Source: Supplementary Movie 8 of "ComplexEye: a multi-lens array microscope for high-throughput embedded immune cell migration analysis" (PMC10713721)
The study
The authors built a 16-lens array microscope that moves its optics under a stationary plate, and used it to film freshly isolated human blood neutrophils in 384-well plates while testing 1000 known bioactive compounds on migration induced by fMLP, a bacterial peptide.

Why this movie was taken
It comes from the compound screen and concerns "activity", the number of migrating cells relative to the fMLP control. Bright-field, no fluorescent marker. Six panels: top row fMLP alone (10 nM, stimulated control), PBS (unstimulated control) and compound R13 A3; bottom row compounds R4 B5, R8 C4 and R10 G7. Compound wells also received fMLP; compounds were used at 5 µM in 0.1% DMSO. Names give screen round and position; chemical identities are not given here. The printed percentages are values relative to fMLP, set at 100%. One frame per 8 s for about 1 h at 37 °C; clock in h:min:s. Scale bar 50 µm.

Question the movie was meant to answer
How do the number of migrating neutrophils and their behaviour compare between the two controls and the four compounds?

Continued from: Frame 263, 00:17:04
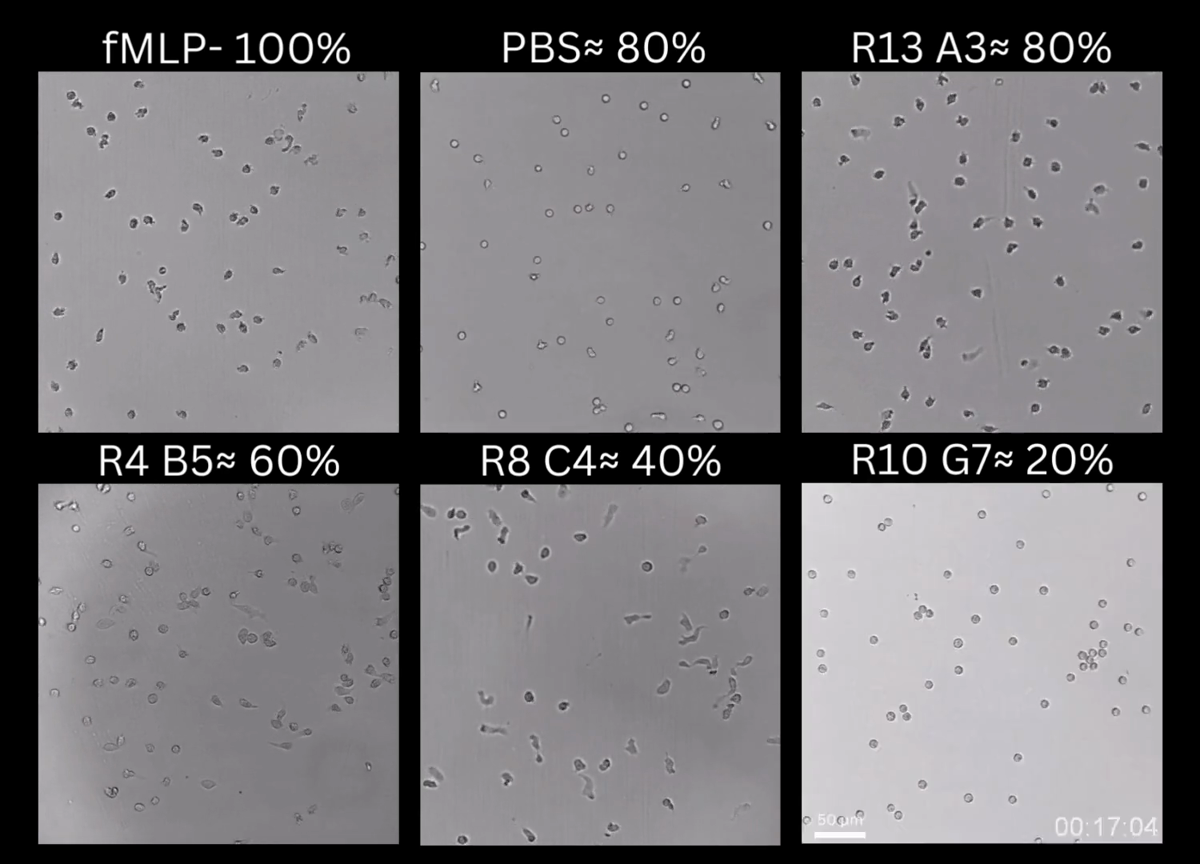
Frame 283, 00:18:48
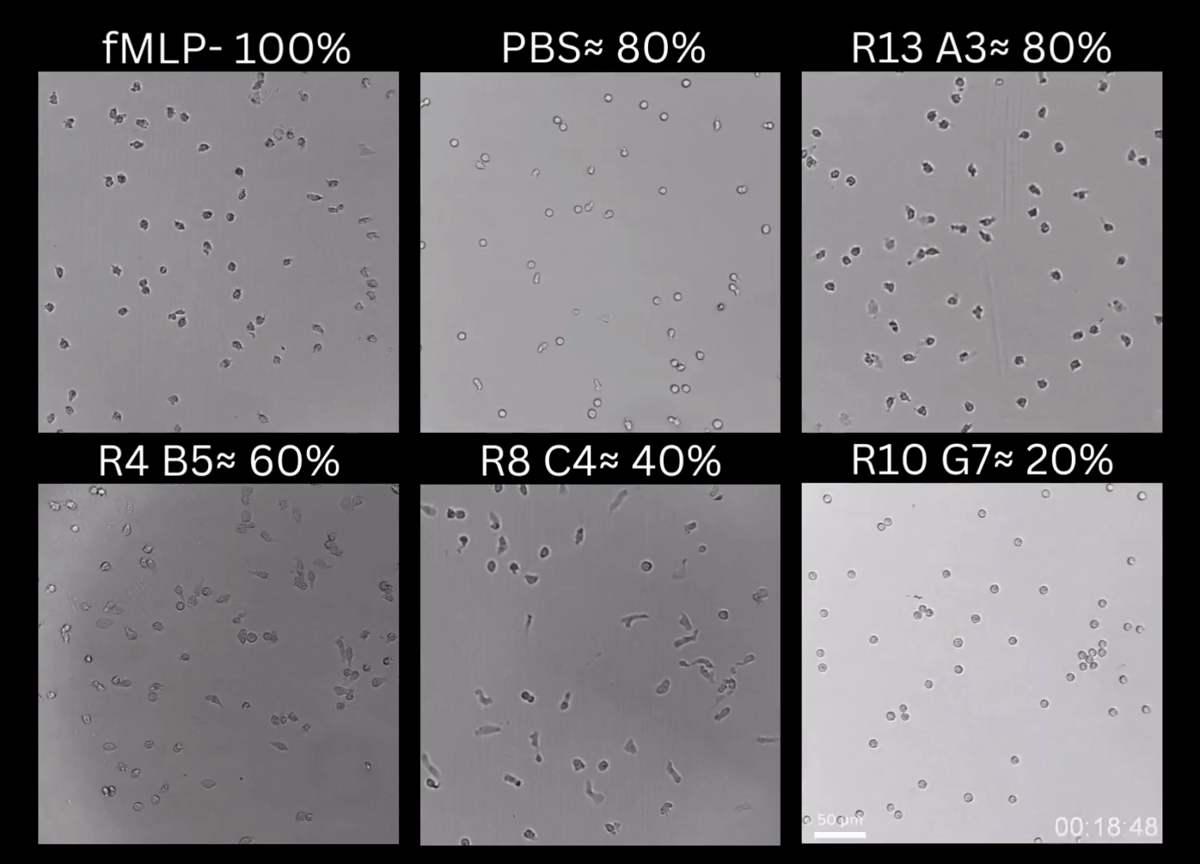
In R8 C4, neutrophils hold stretched shapes rather than cycling through them. Over 104 s several cells on the crowded side stay long and bent, another lengthens without leaving its site, and many remain within a cell length of where they began. Long-lived elongation fits a rear that does not let go better than a front that constantly collapses, though strong adhesion could look the same.

In PBS, two central spheres have gone, and thin, faint cells now lie nearby. These are probably the same cells flattening as they activate; recruitment from the resting pool, alongside the rounding-up noted earlier, would help explain the printed 80%. Most spheres still hold position.

fMLP and R13 A3 cells again redistribute widely, while the fMLP non-responder stays put as its neighbours shift. R4 B5 keeps its mix of reshaping spread cells and stationary compact ones. R10 G7 cells remain round, with clusters intact; signalling block and lost viability stay unresolved.

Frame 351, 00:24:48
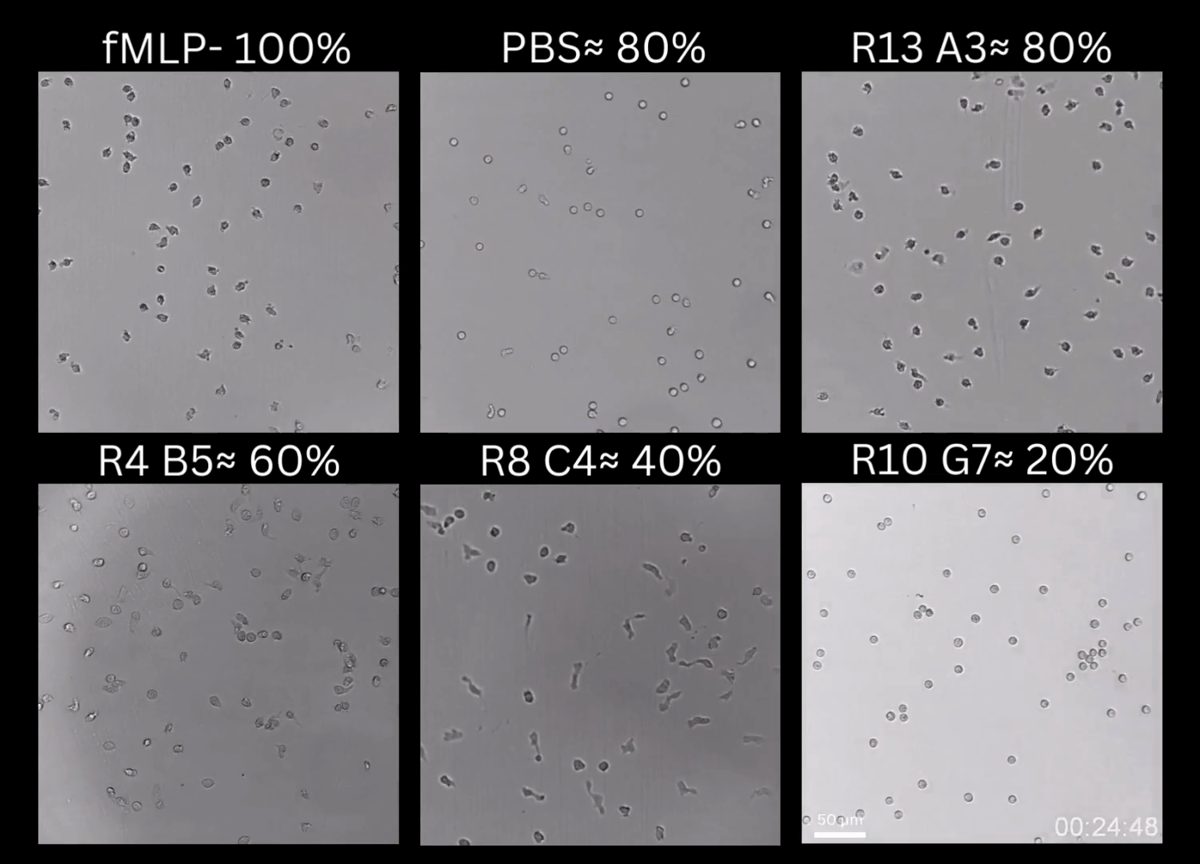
FMLP-stimulated neutrophils still wander and redistribute almost completely, but about five gather near the upper edge, stay close for a minute or two, then loosen. Encounters between crawlers could explain this, while a brief LTB4-like relay cannot be excluded. The round cell stays put, as does a broad, pale cell, perhaps flattened too firmly or dying. R13 A3 cells disperse comparably, with a loose group now near one side.

In PBS, several spheres have left their sites while others barely move. A rounder cell lies near the earlier thin, faint ones, so flattening and rounding may be reversible within minutes, giving a changing active minority.

In R8 C4, a bent cell on the crowded side pulls away from its long tail about two to three minutes into this interval and leaves two or three small dark fragments where the tail lay. Tail ends therefore seem to tear off instead of letting go, which points to a firmly anchored rear. Other long, tailed cells persist, one lies where a round cell sat, and a thin spindle and several compact cells hold their sites, so some never begin crawling. R4 B5 remains mixed, and R10 G7 stays round and almost static.

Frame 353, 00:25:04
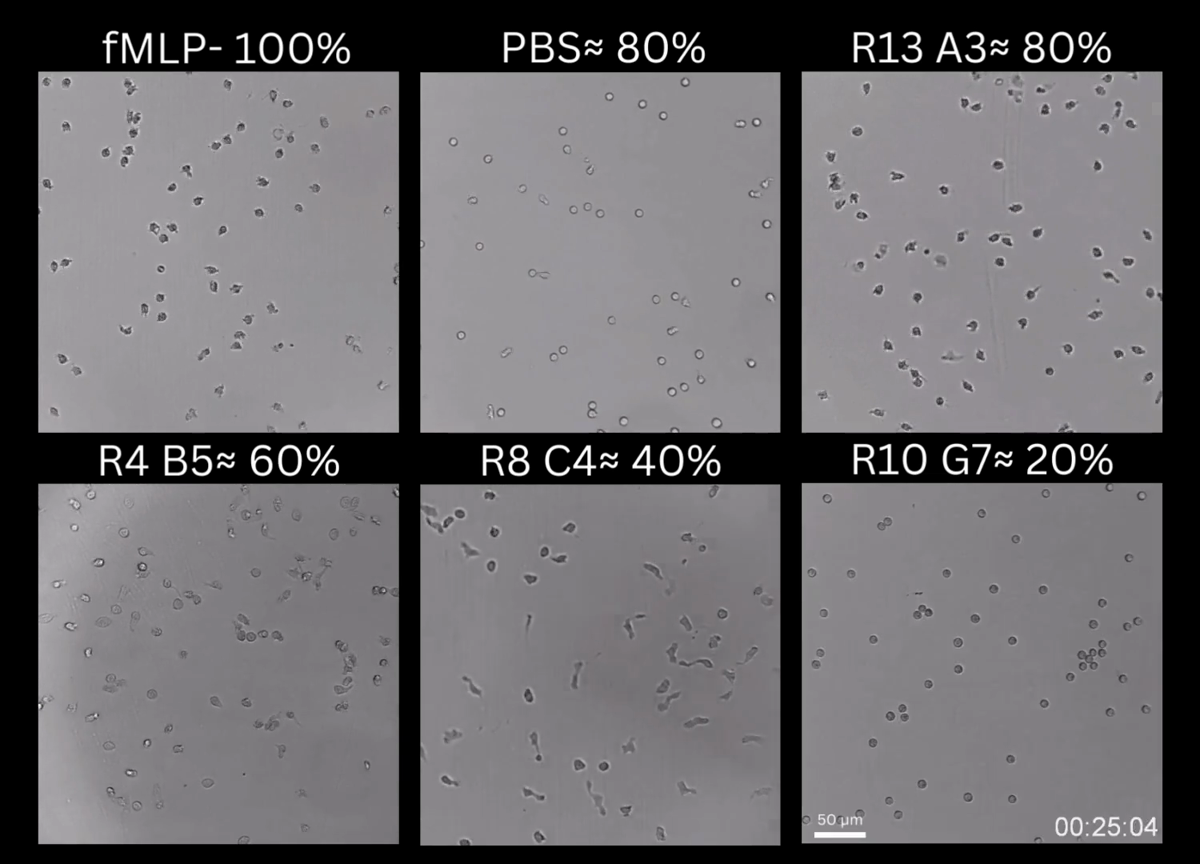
Over these 16 s, a crawling neutrophil reshapes faster than it travels, as expected when the actin cortex reorganizes before the body follows. Most fMLP-stimulated cells shift only about 2-5 µm in differing directions, and the upper-edge group stays loosely together. R13 A3 cells do much the same: near the lower edge, one elongated cell becomes compact almost in place while a neighbour lengthens, so fast front-rear remodelling survives the compound.

R8 C4 cells keep their long, bent or tailed outlines nearly unchanged. Against that rapid cycling, their slow turnover supports impaired rear release or strong adhesion over unstable fronts. R4 B5 cells change little. In PBS, a few elongated cells remodel while the spheres hold position.

R10 G7 cells keep their outlines and cluster spacing (the darkening is illumination). They show no evident blebbing, swelling or loss of cells, which argues against widespread lysis, though intact outlines do not prove viability.

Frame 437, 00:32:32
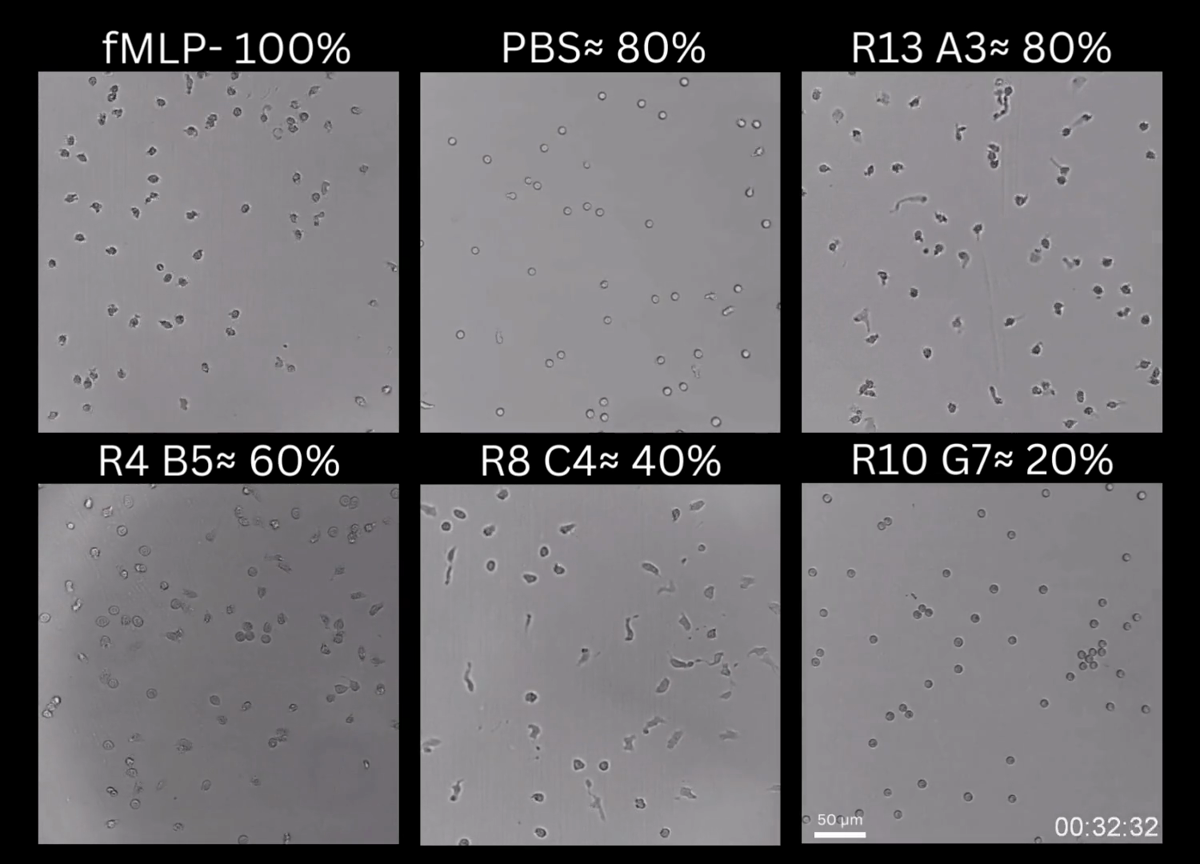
R8 C4 neutrophils can contract, but some break their own tails in doing so. Over seven and a half minutes one cell with a swollen tail end draws its body away, the thin link parts about five minutes in, and the tail end stays behind as a small rounded fragment. One long central cell also draws up into a compact body about 20 µm from where it lay, with small particles nearby that are probably further tail pieces. A body that pulls hard enough to sever its rear has working contractility, so strong rear adhesion or failed detachment now fits best; in other work, elongated neutrophil uropods can detach as trails [PMC7806483]. A third cell stretches from a compact shape into a long strand, so elongation is reversible, while a bent cell, a thin spindle and several compact cells remain fixed.

R13 A3 cells redistribute widely, some trailing long, thin tails, so tails alone do not mean failed migration. Under fMLP, crawlers now crowd beside the stationary pale cell, by chance or perhaps drawn by signals from it; the round cell stays put.

PBS and R4 B5 remain mixed, and R10 G7 is unchanged apart from slight sliding.

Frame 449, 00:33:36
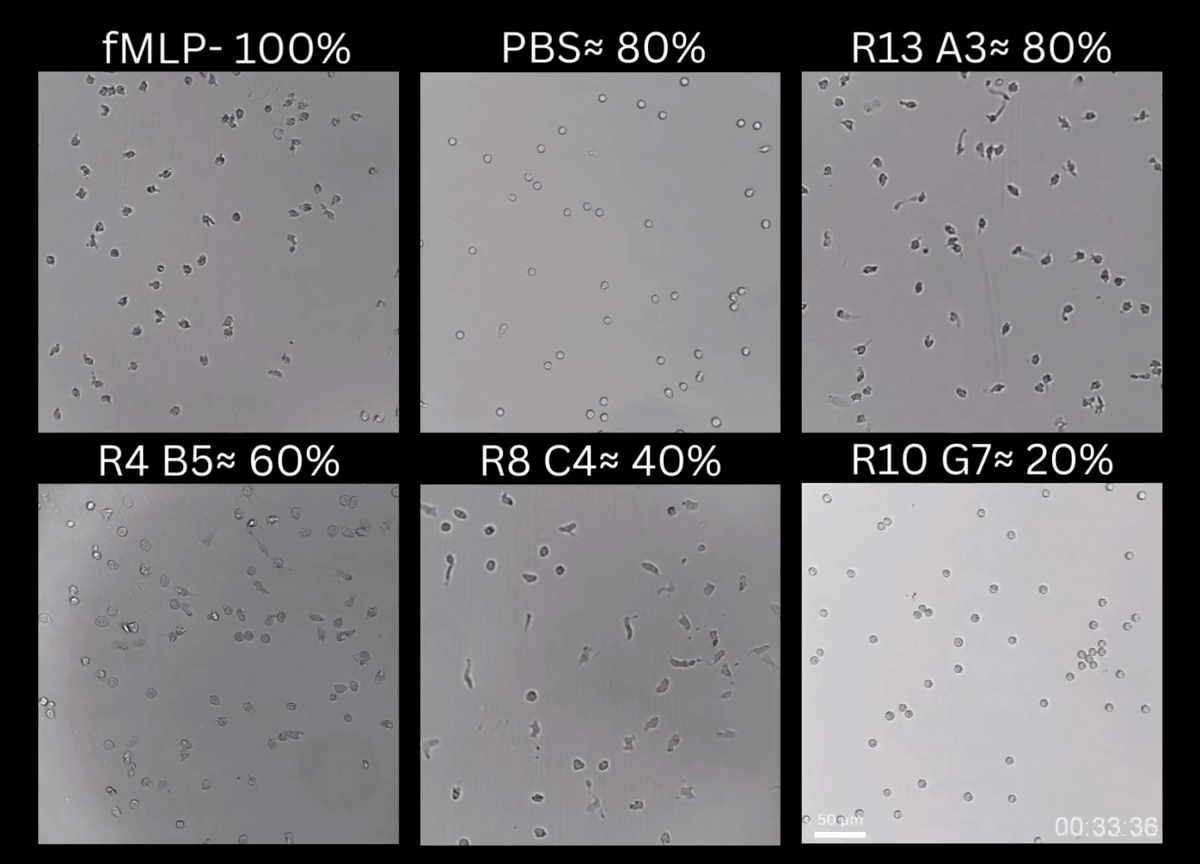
Net travel separates R13 A3 from R8 C4 over these 64 s. R13 A3 neutrophils typically move about 10 µm, and the one with a long, curved tail shortens it from about 40 to 30 µm while its body hardly advances, so rear contraction works there but takes more than a minute when the tail is long. In R8 C4, typical displacement is under 2 µm: the bent central cell, the long cell beside it and the thin spindle keep nearly the same outlines and sites, while only a few cells reshape slightly. A firmly anchored rear still fits.

fMLP-stimulated cells mostly relocate, and the crowd around the pale cell loosens, which weakens the idea of lasting attraction to it. The round cell stays put.

In PBS, two crawlers move up to a resting sphere, and a compact cell becomes thin as it shifts about 10-15 µm, while two elongated cells round up nearby. The active minority thus changes shape within a minute as most spheres rest. R4 B5 remains mixed. R10 G7 stays round and fixed; its brightness changes are illumination.

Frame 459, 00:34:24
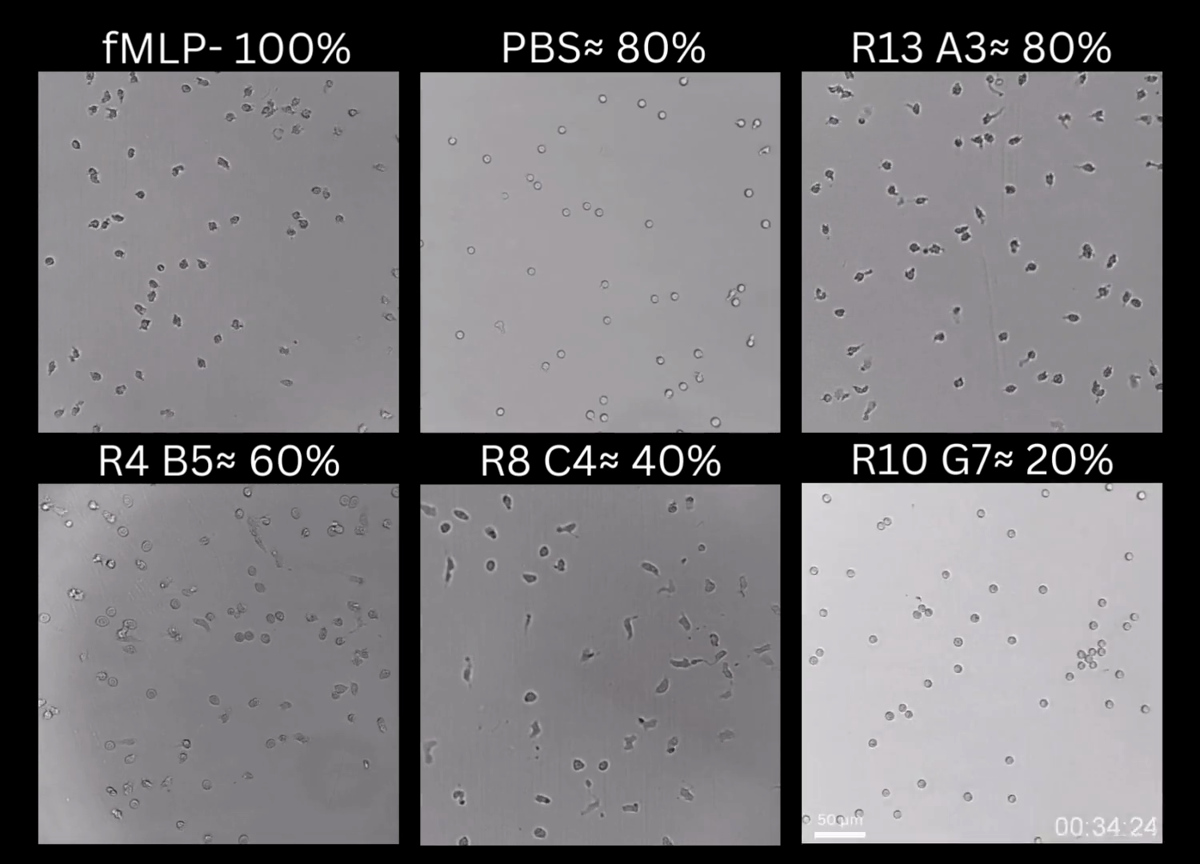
R13 A3 neutrophils differ in how their rears come free. Near the lower edge, one crawling cell draws out into a long shape and shortens again by the end of these 48 s, while most neighbours relocate. The cell with the long, curved tail does not finish retraction: its tail thins to a thread while the tail end stays anchored at its old site, as if about to tear. Rear contraction therefore mostly works, probably through the usual RhoA-myosin II machinery, but a stuck tail end can outlast it.

In R8 C4 the thin spindle and the bent central cell stay almost fixed, but a ragged cell beside them compacts in place and a longer one near the lower edge shortens. Some R8 C4 cells can thus contract within a minute, yet gain little distance, which again favours strong adhesion over weak contractility.

fMLP cells mostly relocate, and several again lie near the pale stationary cell, so local attraction remains unresolved. In PBS, a compact cell flattens into a faint shape and another elongates as it shifts, while most spheres rest. In R4 B5, thin cells form a longer strand beside stationary compact ones. R10 G7 shows no change.

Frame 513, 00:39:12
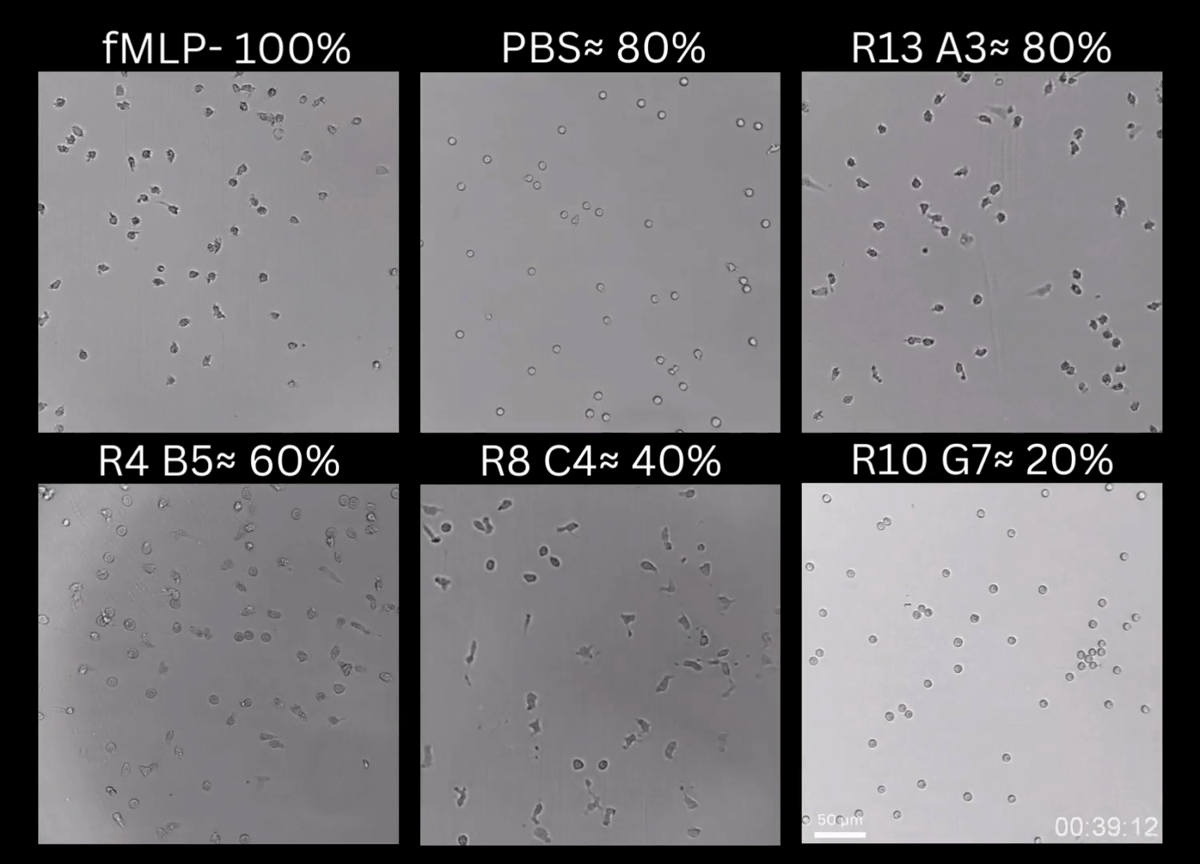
In R8 C4, neutrophils contract and spread with little travel, and their tails stay behind. A long cell near one side draws forward and leaves pieces of its former tail in a line behind it. The bent central cell draws in to a compact, angular body almost in place, still tethered by a thin fibre to a small dark tail end. The ragged cell beside it spreads into a star shape, and a compact cell I had counted as static becomes irregular on its site. Contractility is thus present, and a rear that will not detach explains both the short travel and the fragments better than poor traction does. The thin spindle and a pair of compact cells persist unchanged.

Under fMLP, crawlers redistribute; some line up beside the round cell and leave within a minute, while others repeatedly visit the pale cell. Crossing traffic could explain both. R13 A3 cells also travel widely, and several look pale and thin, probably flattened.

In PBS, most spheres hold position, but a few round cells near the lower edge end about 10 µm away, so roundness does not guarantee rest. In R4 B5, the long strand breaks up while a compact row stays. R10 G7 is unchanged.

